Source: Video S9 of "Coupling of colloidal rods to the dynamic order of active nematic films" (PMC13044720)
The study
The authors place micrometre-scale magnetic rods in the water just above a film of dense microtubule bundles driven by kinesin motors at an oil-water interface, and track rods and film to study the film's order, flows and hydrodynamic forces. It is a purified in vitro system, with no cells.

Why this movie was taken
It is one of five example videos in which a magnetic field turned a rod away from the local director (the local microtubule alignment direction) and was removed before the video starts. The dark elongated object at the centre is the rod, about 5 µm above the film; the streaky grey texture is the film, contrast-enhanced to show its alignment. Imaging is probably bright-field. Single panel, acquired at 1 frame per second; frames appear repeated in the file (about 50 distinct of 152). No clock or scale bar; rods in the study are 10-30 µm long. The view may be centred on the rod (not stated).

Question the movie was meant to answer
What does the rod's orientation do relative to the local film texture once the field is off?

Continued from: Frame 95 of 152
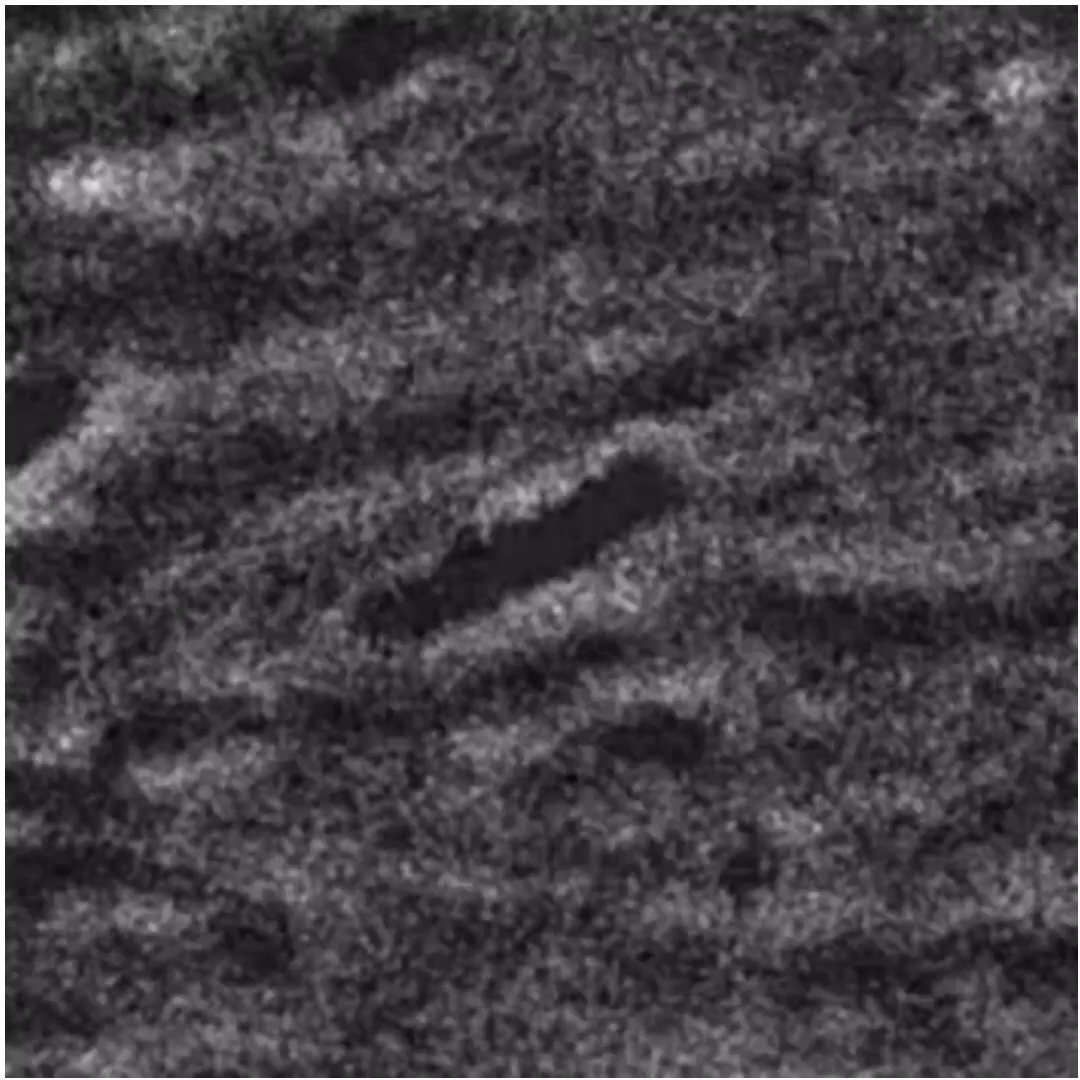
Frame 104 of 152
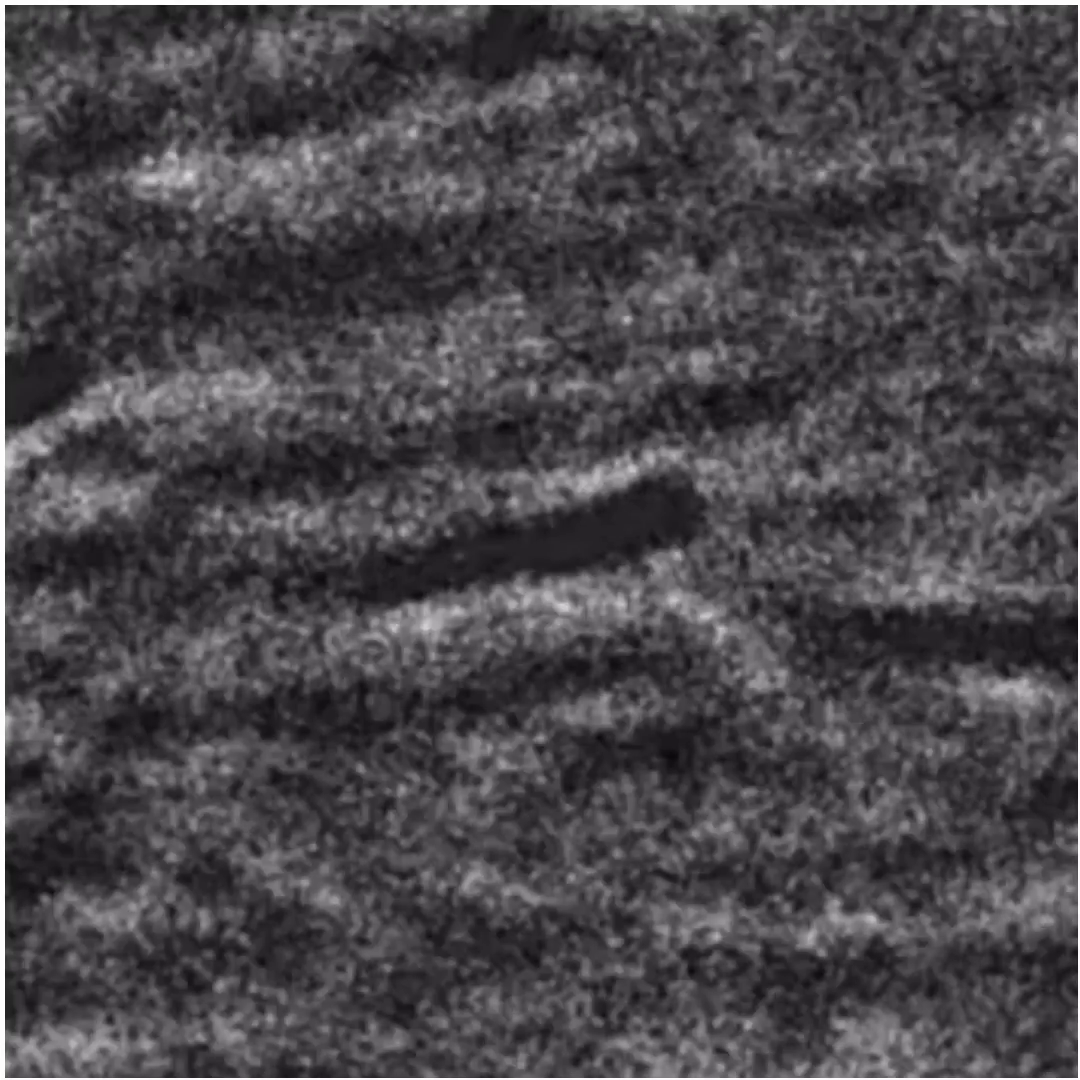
The rod now follows a turning director. It rotates about 15° further in the same sense, spread over all the new images rather than in one jump, and this time the bundles above and to its left flatten too, by roughly 5-10°. The rod therefore stays within about 10° of them, and its last large turn has held. Earlier the bundles to its left and above kept nearly the same tilt while the rod turned. Rod and film turning together means vorticity probably contributes as well, so this step alone doesn't show that the director steers the rod.

Kinesin-driven shear remains visible. Relative to the rod, bundles well above it slide right by a quarter of its length or more, while those below move less. That shear has the right sense to turn both rod and bundles.

Just beneath the rod, a continuous band now runs almost parallel to it, then bends sharply downward past its right end. The bend forms within an image or two and is still there in the last image, perhaps an extending bundle buckling, though no defect is clear.

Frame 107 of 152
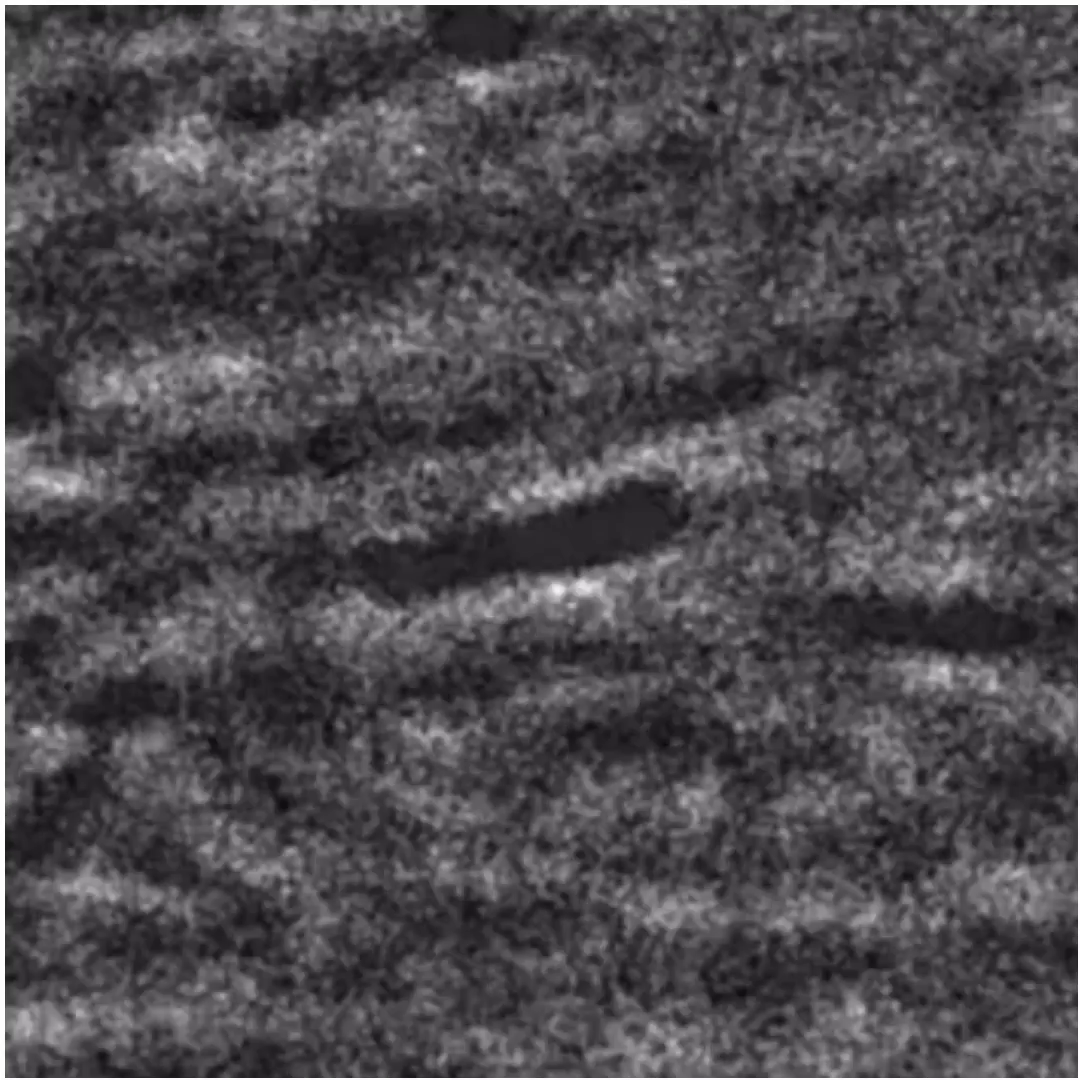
The rod is holding its alignment. Its long axis changes by only 1-3°, within outline error, and it lies within about 5° of the bundle along its upper side, though those to its left are slightly flatter. Having turned into line, the rod now stays there over these two new images, as expected where shear exerts little torque, but this is too short to show a stable state.

The film still rearranges, so kinesin is probably still active. The sharp bend past the rod's right end disappears within one image, and my suggestion of a buckling bundle now looks doubtful. The bundle above that end instead extends straight beyond the rod. Bundles to the lower right slip left by about a tenth of the rod's length, while those above no longer slide clearly right, so the turning shear has probably weakened.

Farther off, below and left of the rod, a steep gap opens beside streaks tilting the opposite way. Bundles may be bending or splaying there, without a clear defect.

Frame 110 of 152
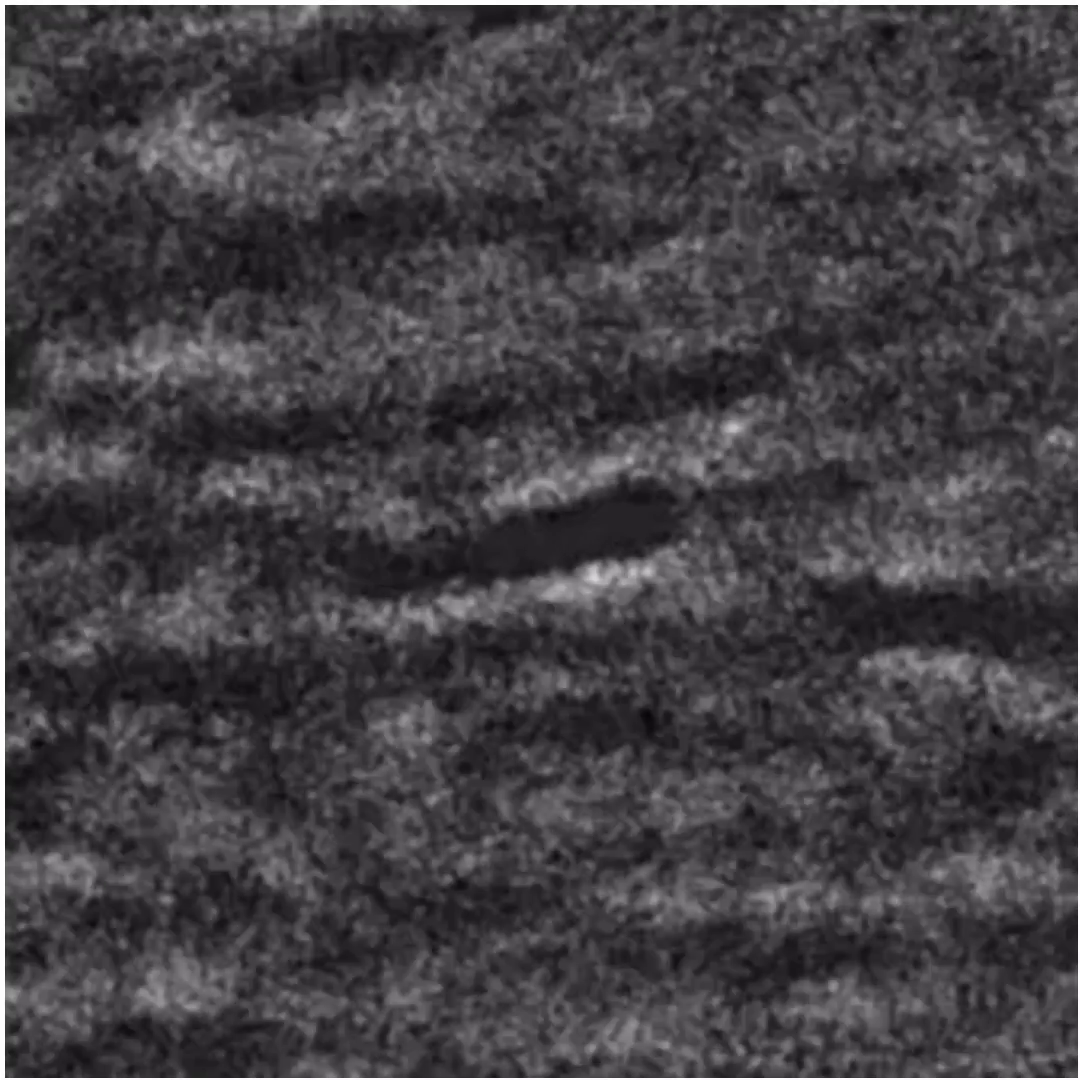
The rod stays aligned. Its long axis wobbles by only about 1-3° over two new images, with no net turn, and it still lies within about 5° of the bundles along its flanks. The left end blends into a similarly dark gap between bundles, which limits how finely the angle can be read.

The film around it keeps reorganising, so kinesin is probably still sliding bundles. Texture below the rod drifts slightly up and left past it. Beneath the rod, the bright band draws out into a longer streak nearly parallel to it, so the local director on both flanks now matches the rod better. Weak turning torque would be expected in that geometry, though the hold is still brief.

Below and left, the steep gap fades and the oppositely tilted streaks break up, while the gap nearer the rod becomes longer and flatter. The bending or splaying I suggested there was therefore transient, or partly a contrast effect. To the lower right, bundles still curve downward away from the rod.

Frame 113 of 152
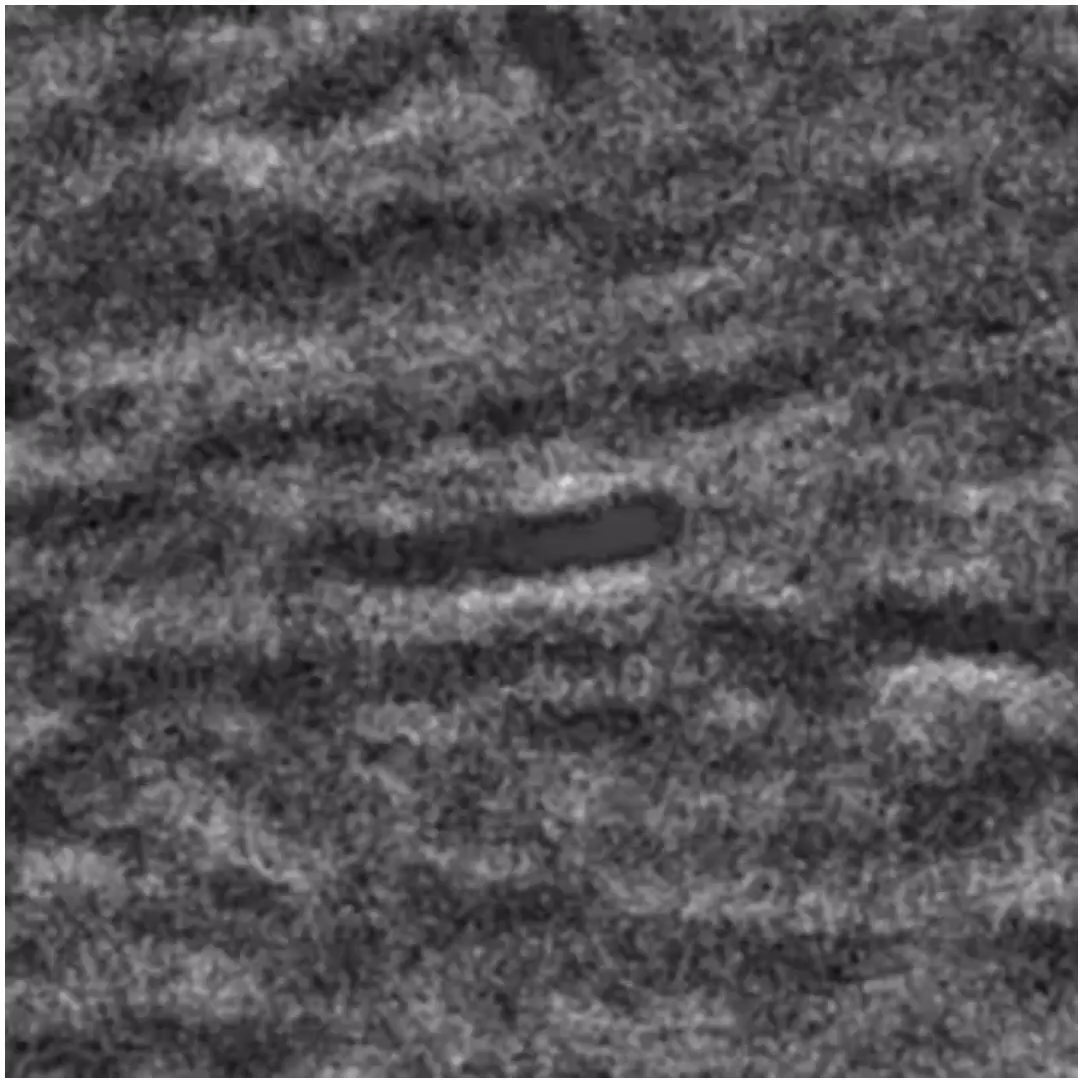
The rod keeps turning slowly in the same sense, by about 4-6° over two new images. Its left end still merges with a dark gap, so this barely exceeds outline error. The bundles along its flanks flatten slightly too, so the rod stays within about 5° of them: it is tracking the local director rather than closing a large angle.

Kinesin-driven shear probably contributes. Relative to the rod, bundles above it slide right by roughly a sixth of its length, while those below and to the right move less, which is the sense that would turn both rod and bundles this way. Local vorticity remains an alternative.

Below and left of the rod, an oppositely tilted streak reappears, so the bending there may not have been as transient as I suggested. At the upper edge, a dark patch that had been cut off by the edge slides farther into view and now lies steeply across the local texture. It is probably the same compact patch that has been travelling right with the film since it was at the far upper left. It could be a suspended particle, another rod or a gap between bundles.

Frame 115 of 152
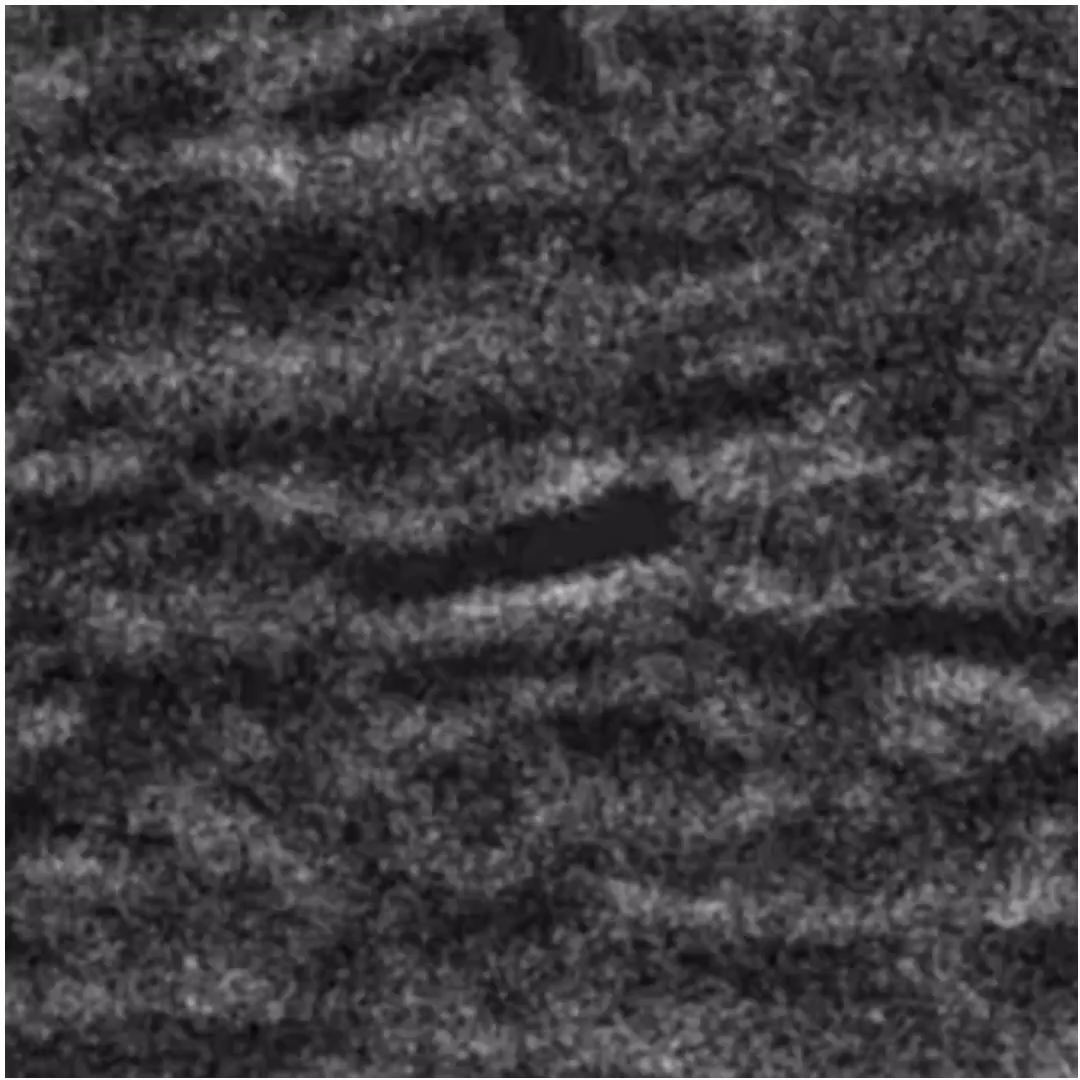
The rod has tilted back slightly, by about 4-5° in one new image, undoing most or all of its last gain. Its left end now separates more clearly from the neighbouring dark gap, so part of that earlier turn was probably outline error. It still lies within about 5-10° of most nearby bundles, so alignment persists but fluctuates. The bright strips hugging its flanks tilt with it. They may be partly optical fringes of the rod, so my closest angle matches there were probably too confident.

Kinesin-driven shear probably continues: bundles above the rod slide right by up to about a tenth of its length, while those below barely move. That would favour turning the other way, so Brownian rotation or a small eddy may explain the setback.

The steep object at the upper edge extends farther into view. It leans the opposite way from how it lay at the far upper left, so it has turned while moving with the film. That makes a suspended object likelier than a simple gap, but with one end still hidden it may be a short rod or a clump of debris.

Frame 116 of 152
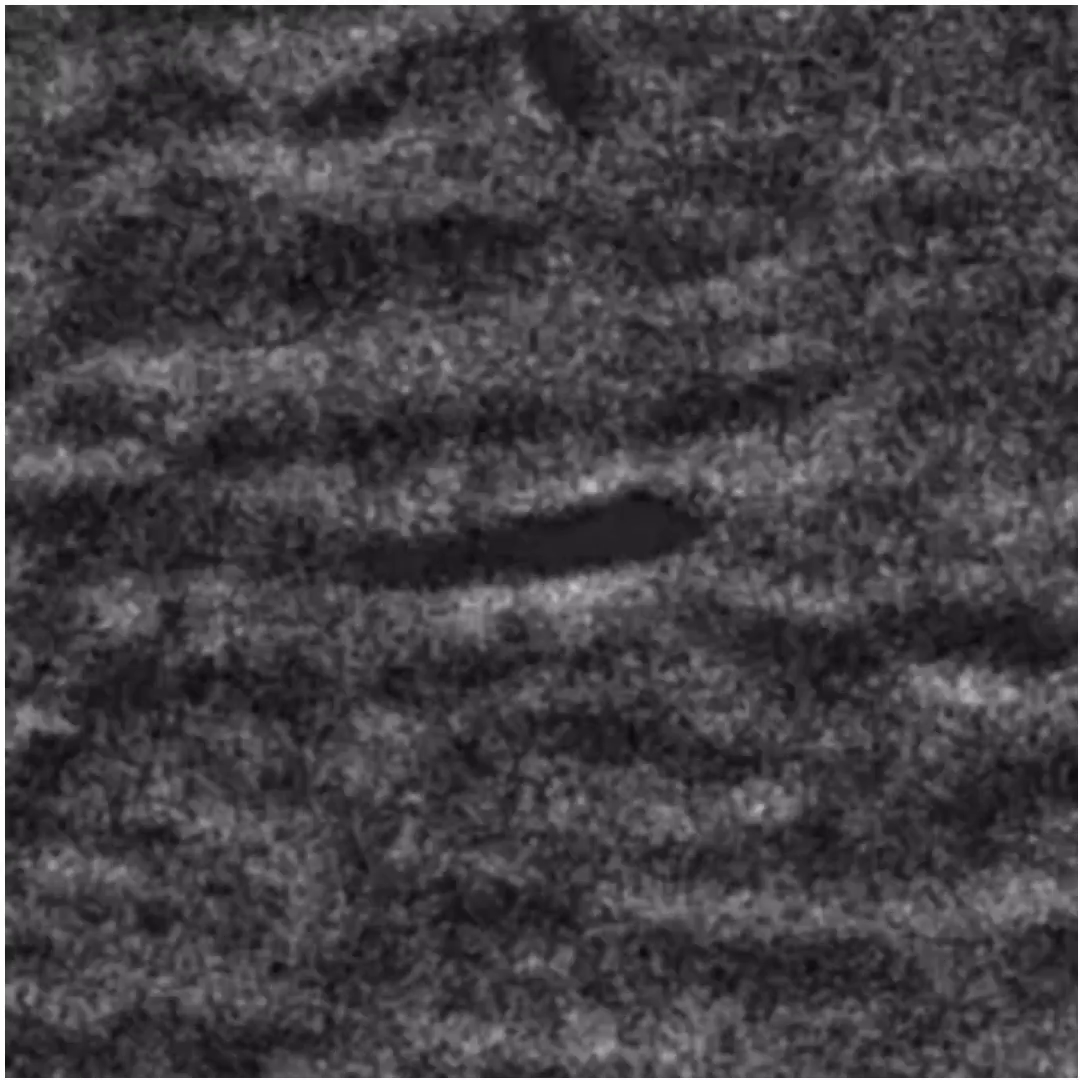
The rod swings back toward alignment, turning about 3-4° in one new image and cancelling most of the last setback. It now lies within about 5° of the bundles above it, which keep nearly the same tilt. Its left end again blends into a dark gap, so some of the change may be outline error. Small reversals that cancel fit an aligned rod jittering about the director under Brownian rotation and fluctuating flow.

Kinesin-driven shear probably helps this turn. Bundles above the rod slide right by about a twentieth to a tenth of its length relative to those below. Beside the rod's upper left flank, a streak that tipped slightly the other way levels out, turning opposite to the rod. That argues against simple co-rotation here, though an optical fringe may contribute.

The steep object at the upper edge comes slightly farther into view, uniformly dark with a tapered end and still strongly tilted across the bundles. Its outline suits a particle or a short rod, and only the visible end can be judged.

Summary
Kinesin clusters powered by ATP slide antiparallel microtubules apart, so the film generates its own flow, and water carries this to the rod about 5 µm above. Here the rod was strongly misaligned at release, crossing the local director at 70-75°. The file holds the first image through frame 38 and the last from frame 116, so neither still stretch says anything about the rod. The real record is about 50 images, or roughly 50 s.

By frame 47, about 6-7 s after the first image, the angle had fallen to just under 40°. The approach then stalled and partly reversed (frames 51-65) before resuming to about 35° (frame 74) and, after one 10-12° step, 25-30° (frame 80). After a pause, a second step of 10-13°, probably over 2 s, brought the rod within 10-15° of bundles on one side (frame 95). It then followed a flattening director over the next images and jittered within about 10° of it until the last image. Film texture kept shifting and bending, so the motors were probably active, but no clear defect formed near the rod.

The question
Once the field is off, the rod turns by the shorter route into line with the local bundles, unevenly, and stays close to them. The movie answers this clearly for this rod. Frames 1, 47, 80 and 104 show the angle closing, and frames 104-116 show a short hold of about 8 s. The rod turned nearly 80° while nearby bundles turned only 10-15° in the same sense, so it was not simply carried round with the texture.

The mechanism is only partly answered. Bundles above the rod slid right relative to those below in nearly every step, a shear of roughly 0.03 per second. Acting on a slender rod, that flow would give about 50-60° of the 77-80° turned, with the correct sense throughout. It would give only a third to a half of the fast early turn, and only about 2° of each large step. It also predicted continued turning during the frame 80-92 plateau, when the rod made no progress. Flow near the rod was not measured, and one rod over 50 s can't establish long-term stability.

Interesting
1. The rod aligned in uneven steps averaging 1.6° per image, with a scatter of about 4° and almost no memory from one step to the next. In water, thermal rotation alone would scatter a 10-20 µm rod by roughly 2-6° per second. The apparent bursts may therefore be Brownian kicks on a steady aligning drift rather than bursts of motor-driven flow. I am fairly sure the turning is uneven, but its source is open because this rod's length is not given. A scale bar and the same rod over ATP-depleted film would decide.

2. The rod may have responded to one persistent shear direction rather than to the director itself, since shear sense and shorter route agree here. In the same study's other release videos rods turn in both senses, which excludes a fixed turning sense of the apparatus but not a shear specific to each film. Releasing one rod tilted either way in the same flow would test it: director-driven alignment predicts the shorter route for both, whereas simple shear favours one sense.

3. A compact dark feature can probably be followed with the film from the far upper left, near frame 57, to the upper edge at the end. Its tilt changed from steep to nearly aligned and then to steep the other way. It is probably a suspended particle, a short rod or debris, and confidence is low. If it is a rod, it was turned by the flow without settling along the director. A wider view with height measurement and a brief field pulse would test this.

